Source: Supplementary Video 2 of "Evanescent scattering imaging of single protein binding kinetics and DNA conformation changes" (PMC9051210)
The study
The authors image single unlabelled proteins on plain cover glass by evanescent scattering microscopy (ESM). Laser light totally reflected at the glass creates a thin evanescent field; light scattered by a protein interferes with light scattered by the glass's natural roughness and is collected from above.

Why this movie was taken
It is part of the antibody-recognition test. There are no cells or fluorescent labels. Glass coated with anti-IgA antibody and blocked with BSA is exposed to purified protein in solution. Three panels, left to right: IgA (20 nM in the paper's kinetic experiment), thyroglobulin (Tg) and IgM, the last two as controls. Greyscale is scattering intensity; a protein at the surface should give a bright spot roughly 1 µm wide, over a grainy background. The paper describes background subtraction and averaging; whether these frames are frame-to-frame differences or accumulated signal is not stated. Illumination for this experiment was 450 nm. Printed clock 0.0 to 4.9 s, 50 frames, about 0.1 s apart. Scale bar 2 µm.

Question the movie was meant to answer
How does each of the three proteins behave at the anti-IgA surface over time, and do they differ?

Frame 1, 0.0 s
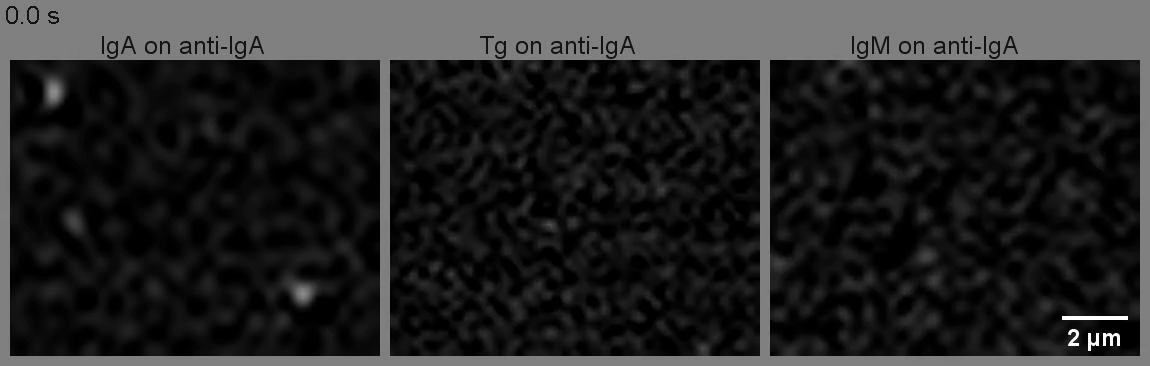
Anti-IgA antibodies fixed to the glass form a capture layer, with BSA filling the gaps so that other proteins find little bare surface to stick to. IgA diffusing in from solution should be held when an anti-IgA binding site docks onto its matching epitope through many weak, short-range contacts. Thyroglobulin (about 660 kDa) and IgM (about 900 kDa) are demanding controls: both are generally larger than IgA and should scatter more per molecule, so small size would not explain a missing signal. IgM also shares the immunoglobulin fold and light-chain types with IgA, so it tests whether the antibody recognises features particular to IgA. The movie asks which proteins stay at the surface long enough to be seen, since freely diffusing molecules cross the evanescent field too quickly to leave a sharp spot.

At the start, IgA is already at the capture surface: two distinct spots and a fainter third stand out from the grain, consistent with individual molecules, though small aggregates are possible. The thyroglobulin and IgM surfaces show only grain with slight bright flecks, so neither shows a convincing newly arrived molecule; one already bound when the background image was taken would be subtracted away. One frame cannot show when the IgA arrived, how long it stays, or whether its attachment is specific.

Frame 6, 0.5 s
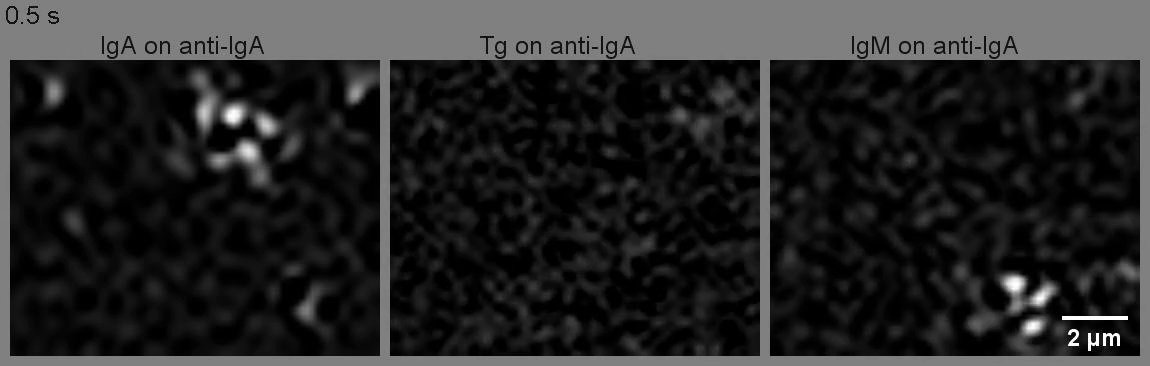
IgA is now registering at the anti-IgA surface in steps. A tight group of bright spots about 2.5 µm across appears within 0.1 s of the start, a separate spot arrives at 0.2 s, one at the group's lower edge brightens by 0.3 s, and others join by 0.5 s. Fixed positions fit IgA held by antibody. However, each step changes only one or two small places while the grain everywhere else stays frozen, so this panel is probably adding arrivals to a stored picture; in a related method, difference images are likewise integrated to show captured molecules (PMC9523780). Persistence here therefore says nothing about residence. Several spots appearing together in one small area are unlikely to be independent arrivals; an aggregate, or interference around one strong scatterer, could explain them. One original spot loses most of its signal at 0.3 s as a crescent rises about 0.6 µm away, through overlapping scattering from a new neighbour or release beside a fresh arrival.

IgM also reaches the surface as faint patches at 0.1–0.2 s. Its background switches to a new reference before 0.3 s, which would erase a molecule that stayed as well as one that left, so their fate is unknown. A brighter IgM group develops elsewhere at 0.4–0.5 s. Thyroglobulin shows only weak flecks, with no convincing binding.

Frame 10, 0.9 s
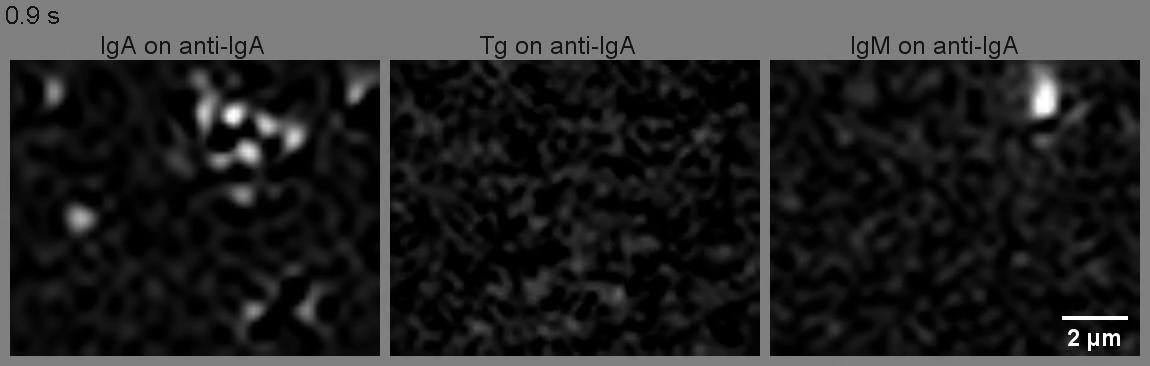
IgA keeps registering at separate places on the capture layer. An isolated IgA becomes distinct at 0.6 s, where there was only a faint fleck. Another appears below the cluster at 0.7 s, a third brightens at its edge by 0.8 s, and a fourth appears beside the crescent at 0.9 s. Their scatter fits diffusing molecules meeting separate antibody sites better than the first crowded group did. Their timing is less informative: one place changes in each step, more evenly than independent arrivals should, so frames may be ordered by event rather than by true waiting time. The 0.7 s spot rises just as the signal that joined the cluster's lower flank at 0.4 s fades to about a quarter, some 0.8 µm away; interference is likely, though IgA could have been released or shifted to a neighbouring antibody. The dark gap beside the crescent is probably overlapping scattering.

IgM visibly lets go. Its bright group collapses to weak remnants by 0.6 s while the subtracted background stays the same, so the loss is real and the contact lasted only about 0.2 s, probably through weak non-specific attachment. A brighter, elongated IgM signal appears elsewhere at 0.9 s; the elongation could be movement during exposure or an aggregate. Thyroglobulin still shows no convincing binding.

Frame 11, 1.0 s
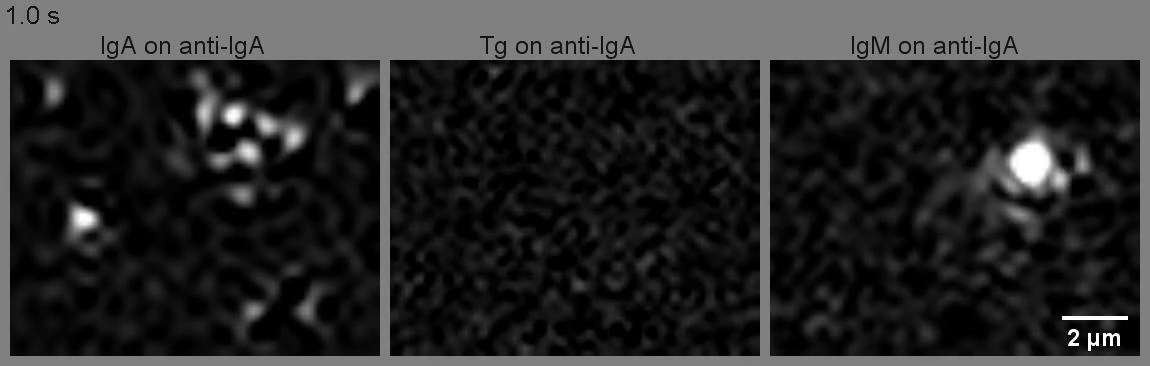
An IgM-sample particle is probably travelling along the surface rather than being caught by it. The elongated signal at 0.9 s has vanished, and a rounder, much brighter one now sits about 2 µm away, roughly along the direction of that elongation. One particle drifting or diffusing close to the glass would explain both, although a separate arrival is equally possible across a single 0.1 s step. Saturation alone would not mark an aggregate, because single IgM signals already saturate in another recording from this study. But this scatterer is unusually broad, with a near-saturated core more than 1 µm wide and fringes around it, which favours an IgM aggregate or other large particle over a single pentamer. Brightness therefore says nothing about antibody recognition here; whether it stays put will.

IgA's cluster and crescent hold their places, as they must if the panel stores arrivals. The isolated IgA brightens and becomes lopsided, perhaps because a second IgA has docked too close to be resolved, though a shift in interference could do the same. Thyroglobulin's weak patches give way to finer grain just as its background switches to a new reference, so their fate cannot be read.

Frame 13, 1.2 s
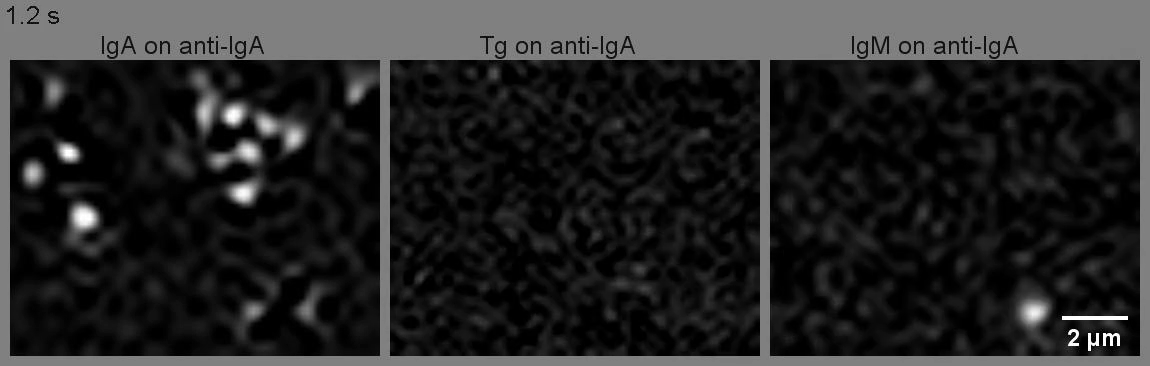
IgA continues to load while the IgM-sample particle pauses and then escapes. The lowest IgA site in the cluster brightens at 1.1 s and stays bright, perhaps because another molecule docks within the same unresolved spot. Two new IgA spots then appear about 1.2 µm apart beside the isolated one at 1.2 s. They could be separate captures within one step, or parts of a single complex. The isolated IgA becomes rounder as they arrive, so its lopsided shape was more likely interference than a second docked molecule.

The large IgM-sample particle shifts only about 0.2 µm by 1.1 s, so it was briefly held or slowed, then is gone by 1.2 s. The subtracted background does not change across that loss, so the particle really left rather than being hidden. A dimmer spot, no broader than a single IgM should be, appears about 4.3 µm away. That is far for a large aggregate to diffuse in 0.1 s, so a different particle is more likely unless flow carried it. Thyroglobulin still shows no convincing binding.

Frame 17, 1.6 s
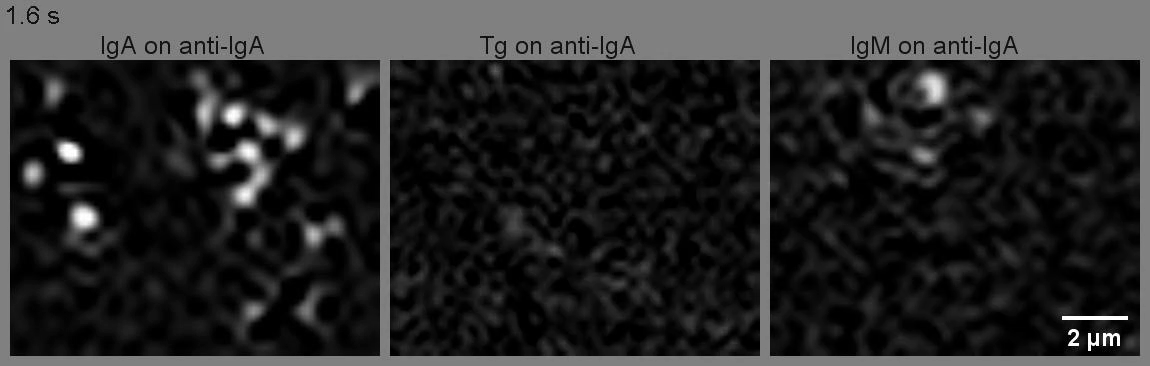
IgA keeps adding signal at antibody sites, though a panel that stores arrivals would not show a molecule leaving. A new IgA signal joins the lower side of the cluster at 1.3 s, and a close pair appears on previously empty surface at 1.4 s. Because its two spots arrive in the same step about 0.7 µm apart, the pair is probably one complex, or one IgA with an interference lobe, rather than two independent captures. One of the IgA spots that arrived at 1.2 s brightens in place at 1.5 s, perhaps through a further docking too close to resolve, or because the same antibody was revisited after an unseen release.

The IgM spot seen at 1.2 s falls to a weak remnant by 1.3 s and is gone by 1.4 s, another brief contact, lost without any change of background reference. The IgM surface then shows only grain until 1.6 s, when a bright arc with fringes and satellite patches spans roughly 3–4 µm. Parts appearing together suggest one scatterer with interference around it rather than several IgM molecules captured at once. Its main spot is no broader than a single IgM's could be, so an aggregate is possible but not required. Thyroglobulin still shows no convincing binding, only a weak patch at 1.6 s.

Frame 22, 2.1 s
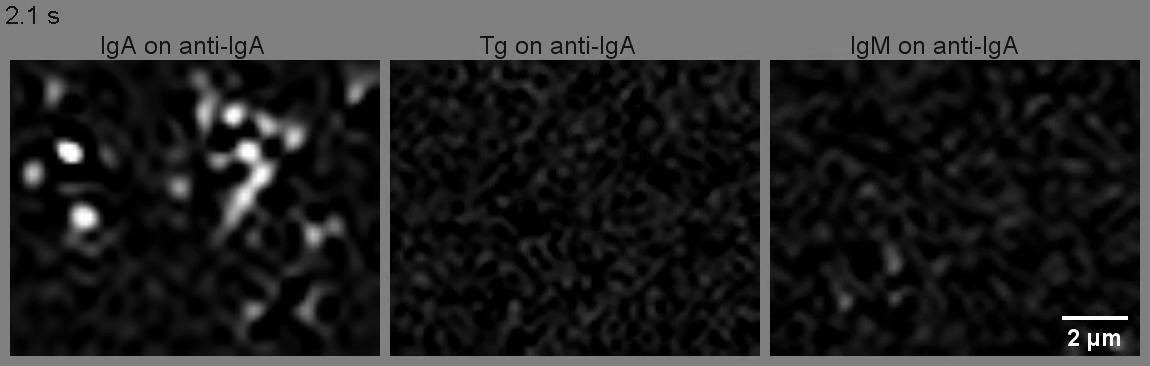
Both controls now touch the anti-IgA surface and let go. Thyroglobulin makes its first convincing contact: a weak patch at 1.6 s sharpens into a spot at 1.7 s, fades in place at 1.8 s and is gone by 1.9 s. The subtracted background stays the same throughout, so this is a real departure after a few tenths of a second, as expected for weak non-specific adhesion, perhaps at a gap in the BSA.

The IgM-sample particle holds its position at 1.7 s, its satellites fixed around it, then vanishes by 1.8 s, again without a change of reference. It was therefore briefly held, and the satellites are probably its own interference fringes. Only weak flecks follow.

IgA adds signal one place at a time: two existing sites brighten at 1.7 and 1.8 s, a spot appears beside the cluster at 1.9 s and a faint one near an earlier IgA at 2.0 s. At 2.1 s the cluster seems to extend a streak about 1.5 µm long. What is added is itself a compact spot about 0.7 µm from the cluster's lowest IgA, so the streak is probably a new docking whose scattering merges with its neighbour's. An IgA molecule, only tens of nanometres across, could not be that long.

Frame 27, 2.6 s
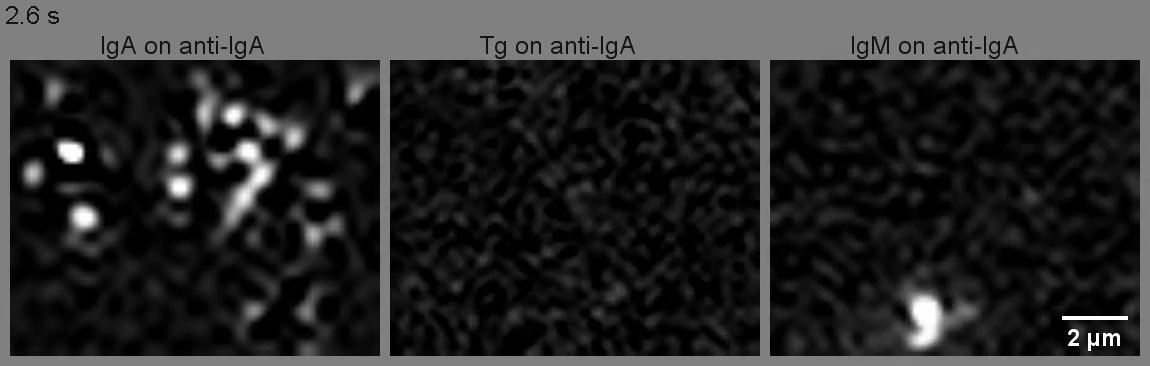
IgA continues to register on the capture layer, at new sites and at old ones. A faint signal between the isolated IgA and the cluster becomes a distinct spot at 2.2 s, a second spot joins about 0.9 µm away at 2.3 s and a third appears on the far side of the cluster at 2.4 s. A weak one shows at the edge of the field at 2.5 s, and a site that brightened before does so again at 2.6 s. Repeated gains at one place fit several IgA docking within one unresolved spot, or one antibody releasing and recapturing IgA. The streak keeps its shape for 0.5 s, as stored or fixed signal would.

The IgM surface again shows only brief contact. Its weak flecks strengthen at 2.2 s into a spot with satellites, then vanish by 2.3 s against the same background, so this is a real loss. At 2.6 s a saturating, comma-shaped signal appears where there was at most a faint patch 0.1 s earlier. It is two or more times broader in area than single IgM signals elsewhere in the study, so another aggregate is likely. Whether it stays is unknown. Thyroglobulin shows only a weak fleck at 2.5 s where its earlier contact was, too faint to call a return.

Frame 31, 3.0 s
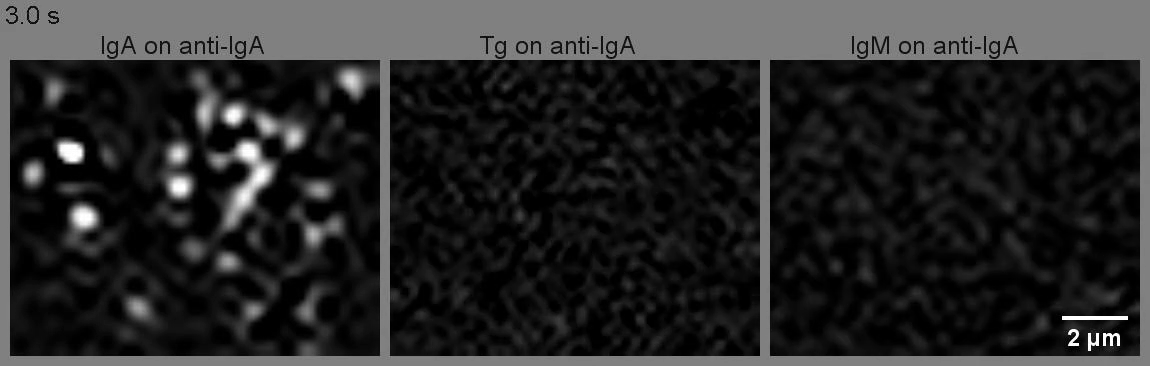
IgA still registers on open surface, so antibody sites remain available there. A molecule lands well away from the cluster at 2.7 s, a faint one settles below the cluster at 2.8 s, and another joins about 1 µm from it at 2.9 s. At 3.0 s a spot brightens at the edge of the field as the weak signal about 0.6 µm from it falls by more than half, which could be interference from a new docking or IgA lost from one site as another fills. The single-step arrivals at 2.7 and 2.9 s are about as bright as the spots present at the start, so those need not be dimers. The brightest sites are ones that have gained signal in several steps, through further docking, recapture at the same antibody, or locally stronger scattering from the glass. The streak's tip shortens slightly as its neighbours arrive, supporting overlapping scattering over a real elongated object.

The large IgM-sample particle is gone by 2.7 s with its background reference unchanged, so its visible contact really ended within about 0.1–0.2 s, and nothing convincing replaces it. Thyroglobulin shows only flickering flecks. Neither control leaves a lasting signal within a stretch of constant reference; IgA's persistence remains unproven because its panel stores arrivals.

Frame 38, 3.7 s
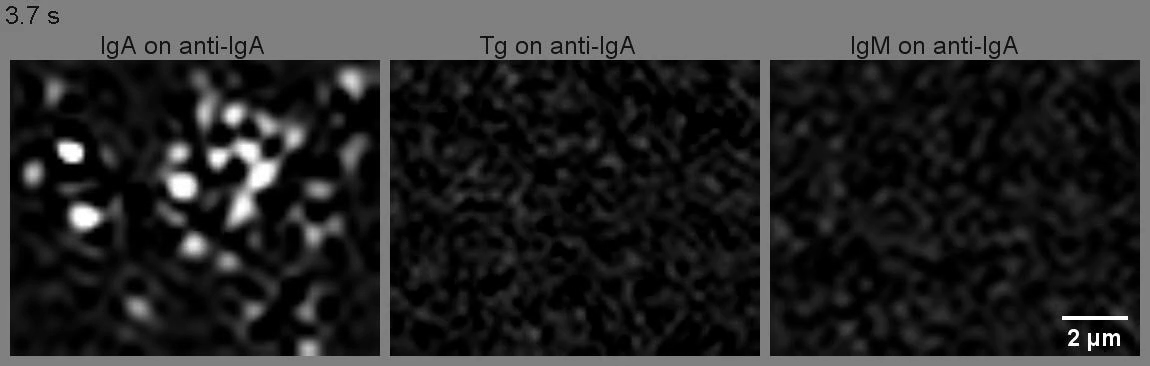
IgA is still registering, at open sites and among molecules already in place. A weak signal at the edge of the field strengthens at 3.1 s, another strengthens inside the cluster at 3.2 s, and an elongated one joins at the opposite side of the cluster from the isolated IgA at 3.5 s. At 3.6–3.7 s the streak thickens and resolves into separate lobes, as expected if new IgA docks among fixed neighbours and their scattering overlaps. The isolated IgA also brightens at 3.6 s, about 5 µm away, so that step probably holds two arrivals. A cluster spot and a faint site below it brighten together at 3.7 s, through further docking or interference from one arrival changing several spots.

Thyroglobulin makes a second brief contact, a patch held in place at 3.2–3.4 s, with a weaker one about 1.5 µm away, and gone by 3.5 s. An IgM-sample particle brightens in place at 3.1–3.2 s and is gone by 3.3 s. Another flashes about 4 µm away at 3.6 s and vanishes by 3.7 s. All three losses occur while the background reference is unchanged, so they are real departures: both controls reach the surface but are not retained. The IgA panel offers no equal test of release.

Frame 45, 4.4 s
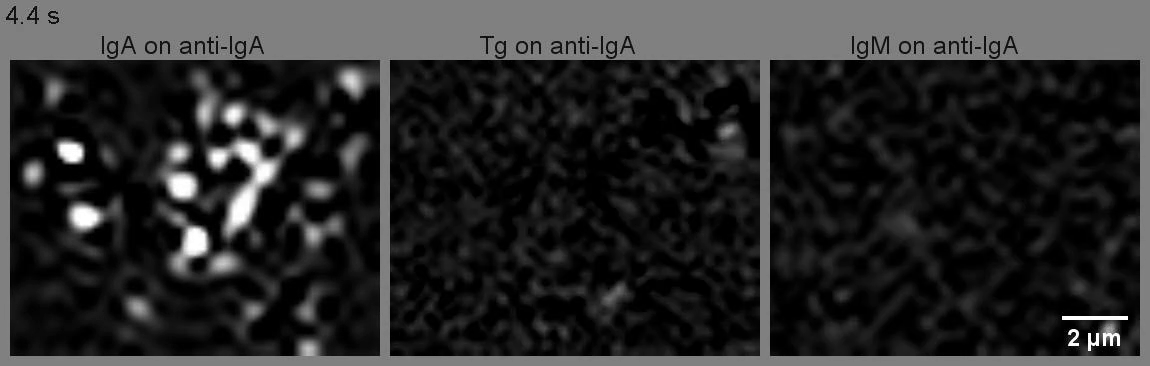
IgA adds signal only at or beside occupied sites, and some signal is also lost there. The site below the cluster brightens at 3.8 s, spreads upward at 4.2 s and draws back at 4.3 s. A weak bridge linking its faint neighbour to the streak forms at 3.9 s and is largely gone by 4.3 s, and at 4.4 s the streak's lower lobe strengthens and elongates as the edges of the lobes above it dim. Gains paired with losses less than about 1 µm away fit interference from IgA docking nearby, but IgA releasing and re-docking close by would look similar. No distinct spot appears on open surface, but 0.7 s is too short to infer that antibody sites are filling up.

An IgM-sample particle is present by 4.2 s, dims without moving sideways at 4.3 s and is gone by 4.4 s, all against the same background, so a brief hold and release is the likely reading. A patch about 1 µm away strengthens as it dims and faintly outlasts it, so it may be a second weak contact rather than a fringe.

Thyroglobulin shows two weak contacts at 4.4 s, one strengthening from a faint patch and one new at the field's edge; whether either lasts is open.

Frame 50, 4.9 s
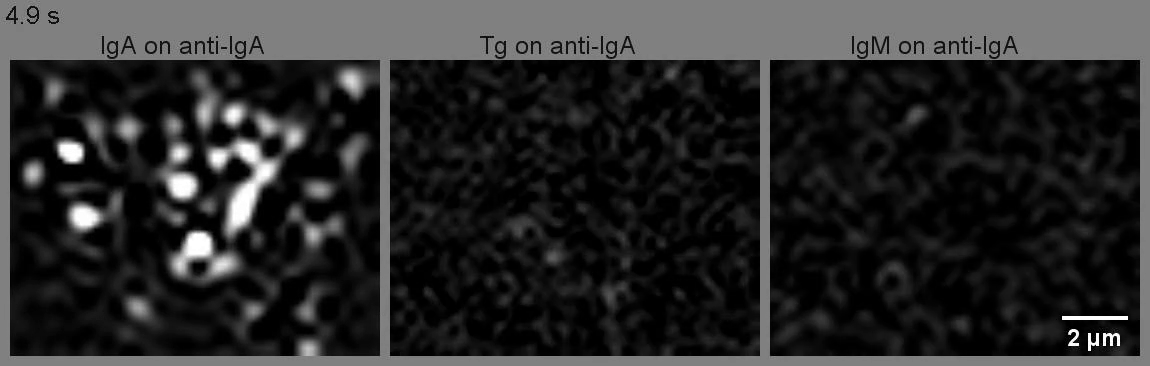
IgA is still registering on open surface as the movie ends, so the lull there did not mean the sites were full. A faint spot appears between an earlier bright IgA and the cluster at 4.5 s and strengthens at 4.7 s, when a second appears about 1.3 µm away beside the cluster; a third joins on the other side of the first at 4.8 s. Below the cluster, signals that had been spreading close into a loop at 4.5–4.6 s, probably overlapping scattering after nearby dockings.

The thyroglobulin contact at the field's edge is lost by 4.5 s against an unchanged background. The other weakens by 4.6 s but flickers near its place to the end, barely above the grain. An IgM-sample particle appears weakly at 4.6 s, peaks at 4.7 s, dims at 4.8 s and leaves only a faint ring, having shifted about 1 µm, mostly in one direction. It was probably dragged or diffusing along the surface without a firm hold; the ring may be defocus or interference. A weaker IgM spot persists from 4.8 s, its fate unseen.

Overall, IgA events pile up while the controls touch and leave. That fits specific capture, but a panel that stores arrivals cannot give IgA's residence time.

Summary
Anti-IgA fixed to glass captures IgA from solution, while BSA limits non-specific sticking. Two or three IgA signals at 0.0 s become some 25–30 distinguishable sites by 4.9 s. A tight group appears within 0.1 s, perhaps from one aggregate or strong scatterer; later signals come one small place at a time, on open surface (0.6, 1.4, 2.7, 2.9, 4.5–4.8 s) and at sites already occupied. The IgA panel is frozen except where something arrives, so it is effectively a growing record of events. Signal is sometimes lost beside a new arrival (0.3, 0.7, 3.0, 4.3–4.4 s), through interference or possibly release.

Thyroglobulin makes only weak contacts, at 1.6–1.8, 3.2–3.4 and 4.4 s, the clear ones lost within a few tenths of a second. IgM-sample particles arrive more often and more brightly, but most are gone within about 0.1–0.3 s. At 4.9 s only flecks, a faint ring and one weak IgM spot remain on the control surfaces.

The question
The three proteins differ in this display. IgA signals accumulate; thyroglobulin rarely touches and leaves; IgM touches more often and is not retained. The IgA frames at 0.0, 1.0, 2.1, 3.0 and 4.9 s show the build-up. IgM's bright particle at 1.0 s is gone by 1.2 s, and thyroglobulin's 1.7 s spot by 1.9 s.

The movie answers partly. The control departures are mostly real: each control frame is compared with a reference that stays fixed for about 0.5 s (IgM) or 1.0 s (thyroglobulin), and nearly all clear losses fall within such stretches. Only IgM's first faint patches at 0.2–0.3 s and thyroglobulin's flecks at 0.9–1.0 s coincide with a reset that would erase bound and departed molecules alike. IgA's persistence is not a measurement of residence. Every 0.1 s step adds a change, almost always at a single place, far more evenly than independent arrivals would, so its clock may not give true waiting times either. In a related method, arrivals are bright and departures dark in difference images, which are integrated to show net capture (PMC9523780). In another recording of this study, where the surface carries anti-IgM, one IgM signal stays in place for about 12 s, so this optical approach can show lasting capture. One field per protein, unstated control concentrations and no IgA-on-BSA surface prevent firm conclusions about specificity.

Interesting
IgA signals return to or beside earlier places more often than chance: 33 of the 48 steps after the first have another within 0.45 µm, against about 12 for random placement. The separate sites, by contrast, are spaced much as random ones would be, so patchy antibody is not required; the sparse lower-left area is suggestive only, having been picked out after viewing. IgA may release and be recaptured by the same or neighbouring antibodies, several IgA may dock within one spot, or interference may alter nearby signals. Confidence is low to moderate. Raw difference images showing dark departures as well as bright arrivals, with labelled anti-IgA in the same field, would separate these.

Single-step IgA arrivals late in the movie are about as bright as those at the start, and the brightest sites gained signal in several steps. That fits repeated events at one site better than a few large IgA molecules, with low confidence. Compare size-fractionated monomers and dimers using calibrated brightness.

Most IgM-sample particles are no broader than single IgM signals in the study's other recording, so these may be single pentamers making brief contact. Only those at 1.0–1.1 and 2.6 s are clearly larger, probably aggregates, and one ordinary particle shifts about 1 µm at 4.6–4.8 s. Weak, many-armed contacts could let IgM pause and slide. I am fairly confident of the brief contact, less so of sliding. Remove aggregates by size-exclusion chromatography, then track at higher frame rates with flow stopped, on anti-IgA and BSA-only glass.

